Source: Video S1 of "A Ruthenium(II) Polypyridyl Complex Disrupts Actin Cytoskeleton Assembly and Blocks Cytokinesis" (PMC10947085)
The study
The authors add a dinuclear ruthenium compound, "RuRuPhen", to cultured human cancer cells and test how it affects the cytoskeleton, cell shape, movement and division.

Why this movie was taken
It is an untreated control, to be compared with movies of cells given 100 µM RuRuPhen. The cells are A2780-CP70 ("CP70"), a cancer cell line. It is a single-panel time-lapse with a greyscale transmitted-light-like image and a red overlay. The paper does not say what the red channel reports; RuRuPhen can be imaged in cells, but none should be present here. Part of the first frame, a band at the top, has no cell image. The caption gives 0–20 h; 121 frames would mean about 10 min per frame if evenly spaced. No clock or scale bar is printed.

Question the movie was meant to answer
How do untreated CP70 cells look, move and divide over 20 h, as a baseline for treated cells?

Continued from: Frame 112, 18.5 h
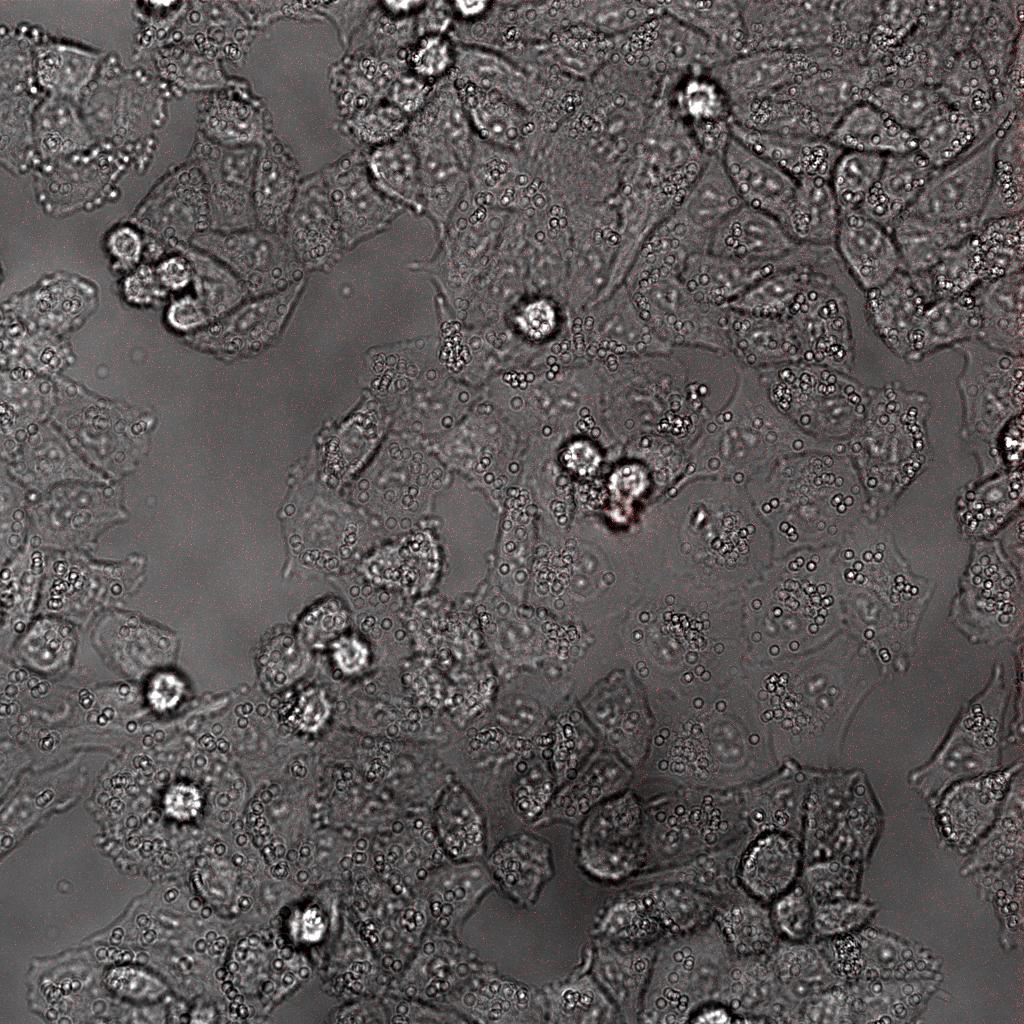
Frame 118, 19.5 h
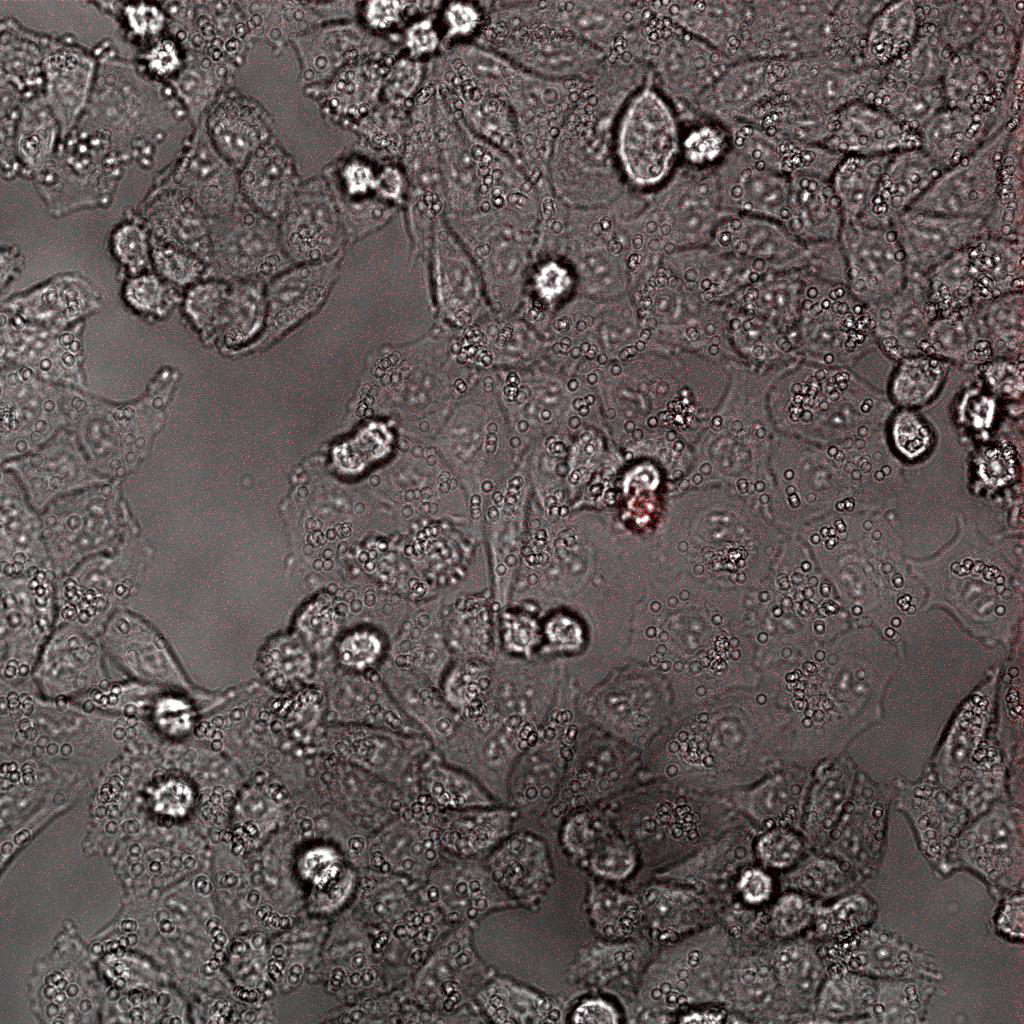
Several cells complete mitosis almost together, with rounding and cleavage still fast near the end of this untreated run. At the central island's upper left, a cell lens-shaped at 19.2 h is a sphere at 19.3 h and pinched by 19.5 h, fitting anaphase followed at once by actomyosin furrowing. A cell toward the right edge and another in the lower central island go from sphere at 19.3 h to two daughters at 19.5 h. The top sheet's edge cell rounds by 18.8 h, trailing probable retraction fibres, and divides by 19.2 h. A spindle-shaped cell in that sheet narrows for about 40 minutes, then swells into a lens, probably once its adhesions give way.

The unlabelled round cell in the fluorescent group, a daughter of the 16.2 h division, flattens within ten minutes, by 18.8 h, so it was slow to re-spread rather than dying. Bright bodies in the upper-left island also start spreading, suggesting delayed recovery. The top sheet's two bright bodies stay round, and the label stays on its irregular mass.

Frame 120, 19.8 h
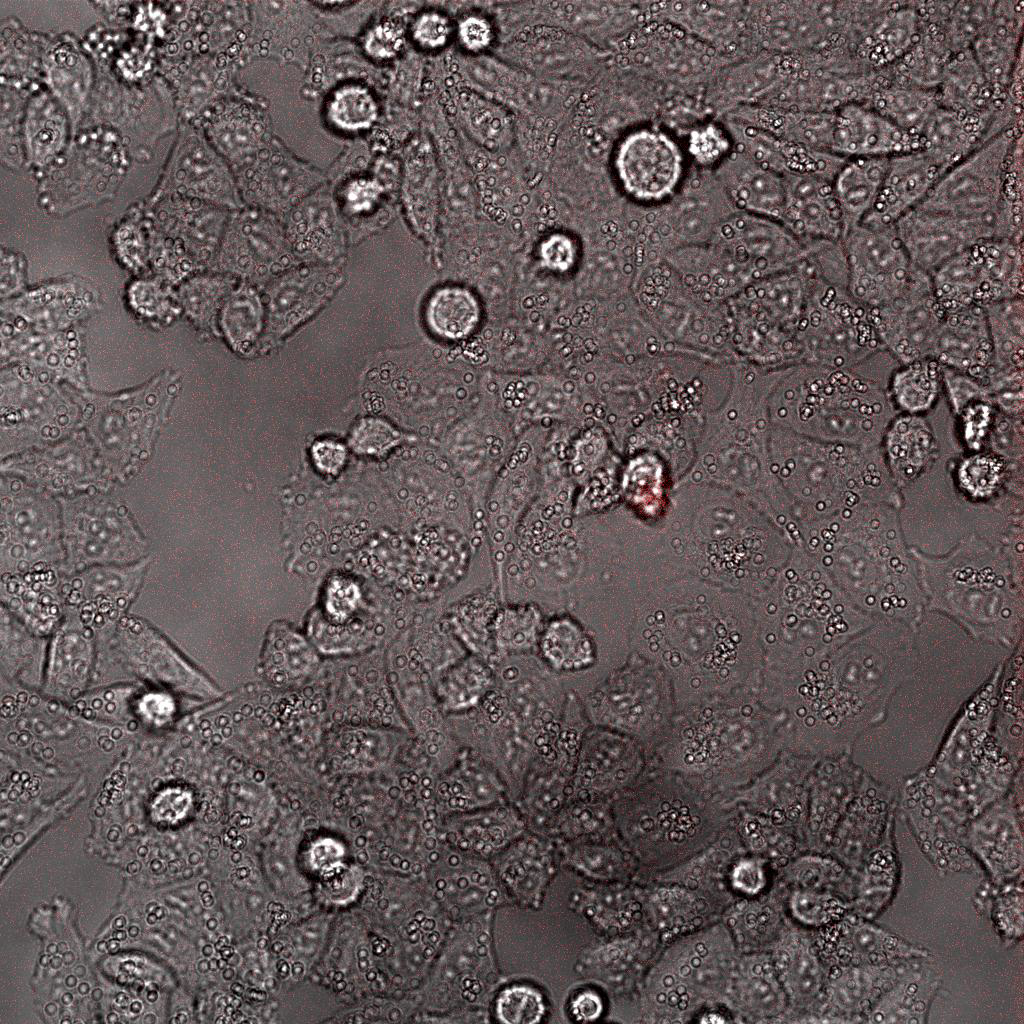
Untreated cells are still entering and leaving mitosis quickly near the end of the run. In the central island's upper left, the pinched cell becomes two separate spheres by 19.7 h, and by 19.8 h one daughter tapers into a process over the sheet while its sister stays compact. Furrow ingression and the start of re-spreading thus take about 20 minutes, probably through rapid renewal of protrusive actin and adhesions. The lower-central daughters are also becoming angular and flatter.

Entry continues alongside. In the top sheet, the lens-shaped cell finishes rounding by 19.7 h. A flat, elongated cell at that sheet's lower edge becomes a sphere in ten minutes, leaving a fine trail that is probably retraction fibres, and another cell near the upper-left island rounds by 19.8 h. The lens-shaped cell forms a sphere about 1.4 times as wide as the typical mitotic cell here, or nearly three times the volume, perhaps a polyploid cell, though size alone cannot show this.

The top sheet's two bright bodies stay round, and the label stays on its irregular mass, still favouring dying cells or debris.

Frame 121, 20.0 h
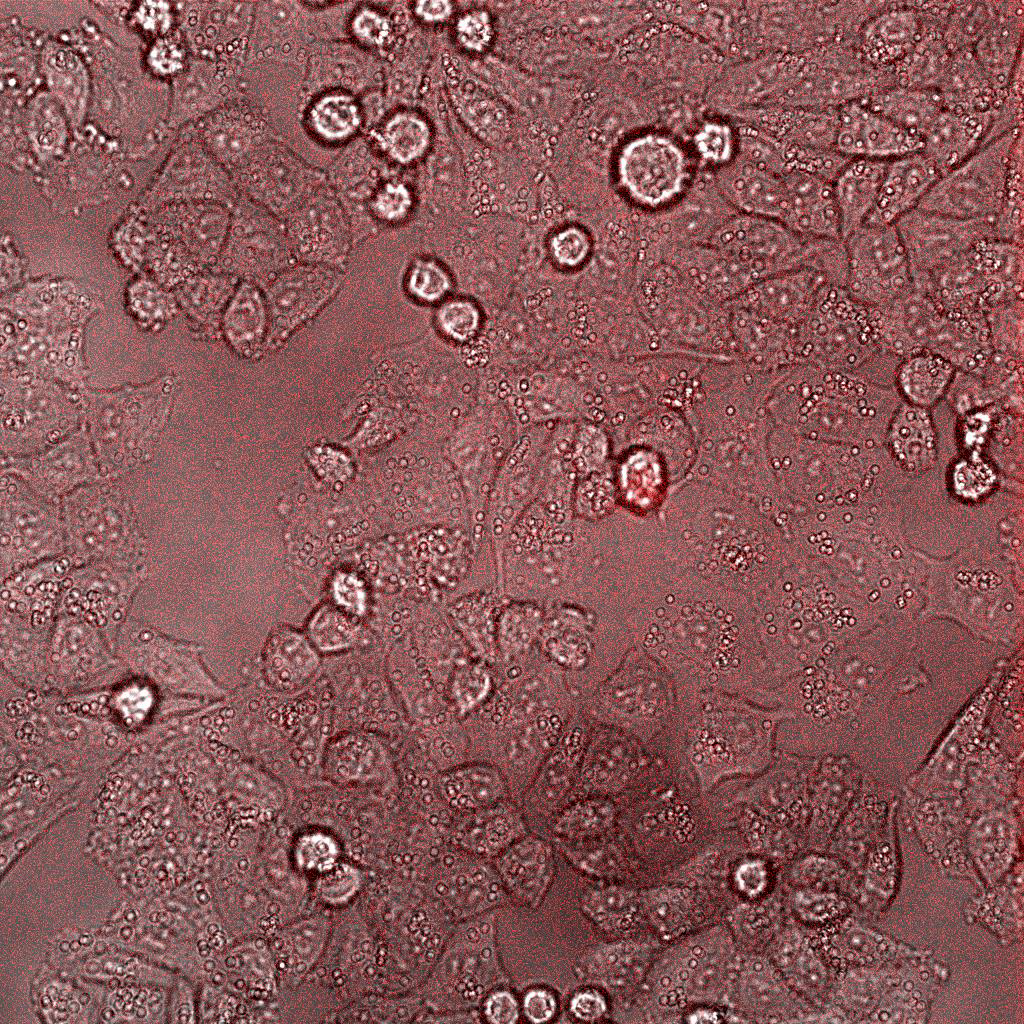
Untreated cells are still running from mitotic entry to cleavage without obvious delay at the end of the run. The top sheet's lower-edge cell, flat half an hour ago and a sphere at 19.7 and 19.8 h, is now two equal daughters, so chromosomes were probably condensing before it rounded. A sphere in the bottom sheet has also split. Near the upper-left island, an elongated cell has apparently pulled in its tail and rounded beside the previous sphere; both are full-sized, fitting a neighbour's mitotic entry better than division. The unusually large sphere remains undivided.

Recovery continues too: the compact sister at the central island's upper left becomes knobbly and lower, beginning to spread, while a bright round cell in the lower-left sheet, compact for at least two hours, flattens within ten minutes, showing that roundness there was temporary. The top sheet's two bright bodies stay round.

The label still fills one end of the round body it has accompanied since about 16 h, now with a smooth, oval outline, so stuck debris, engulfed material or a dying carrier all remain possible. The field-wide rise in red signal includes cell-free areas, so it isn't cellular uptake.

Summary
Untreated CP70 cells alternate between adherent interphase, when they spread, crawl and form sheets, and brief rounding for division. At 0 h they form small groups separated by open substrate. By 2.7 h several have rounded, divided and re-spread; a burst of divisions follows by 5.2 h and another around 12.5 h, though divisions occur throughout. The star-shaped cell that splits at 1.2 h apparently gives two daughters that both divide at 12.3–12.5 h, a cycle of about 11 h if frames are ten minutes apart.

Flat cells typically become spheres within 10–60 minutes, probably through adhesion release and cortical actomyosin tension. Metaphase plates, visible from 1.0 h, give way to two daughters in about 10–20 minutes, implying working spindles and cytokinesis, although neither microtubules nor actin is labelled. Many daughters flatten within an hour and rejoin neighbours. Division and spreading together enlarge the islands from roughly half the field to about nine-tenths: neighbouring islands begin to merge by 14.7 h, bridge the central gap by 17.0 h, and leave a largely continuous, still gapped layer at 20 h. Contacts remain changeable; a cellular bridge formed by 7.7 h was released by about 8.7 h. A minority of daughters recover slowly, and some bodies stay round.

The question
The movie answers this partly. It clearly shows a qualitative baseline: flat, polygonal or branched cells with granules and extended processes (7.7 h), rapid rounding and division (1.0–1.2 h, 11.0–12.5 h, 17.2–17.8 h), and continued division at 20.0 h. Movement is mostly slow rearrangement, with protrusions, retraction and merging of islands between 7.7 and 17.5 h. The baseline includes daughters that stay round for hours and then spread, and possibly some death, so round cells alone would not prove a drug effect.

It cannot give a migration speed, a division rate or direct cytoskeletal organisation without tracking, scale and labels. A single field also shows no replicate variation, and the file's identity is uncertain.

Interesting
Neighbouring cells often divide within minutes of each other (11.5–12.5 h, 16.0–16.5 h). Shared ancestry is my preferred explanation, and the 12.3–12.5 h quartet appears to be two sisters dividing together. I am fairly confident of that pair but less sure of the rest. Lineage tracking with a FUCCI reporter, compared with shuffled positions, would test it.

Sisters differ in recovery: one daughter often flattens within an hour while the other stays round. Such bodies flattened after about seven hours in the lower-right group (10.7 h), three in the central island (11.7 h) and two and a half in the fluorescent group (18.8 h); one born at 4.8 h apparently divided at 16.2 h. Crowding, DNA damage or mitotic error could contribute, and the top sheet's bright bodies never spread. I am confident of the variation but not of its cause. H2B imaging with caspase and γH2AX reporters, at several densities, would separate these.

Strong red puncta occur in one cell at 0 h, and the signal then changes hosts: it stays with that cell's daughters, overlies a compact neighbour from about 12 h, and sits on another cell's daughter from about 16 h. Sticky or engulfed debris fits this best, so bright vesicles may not always mean drug uptake. I am confident of the moves but unsure of the source. Spectral imaging, lysosome staining and a viability dye would help.

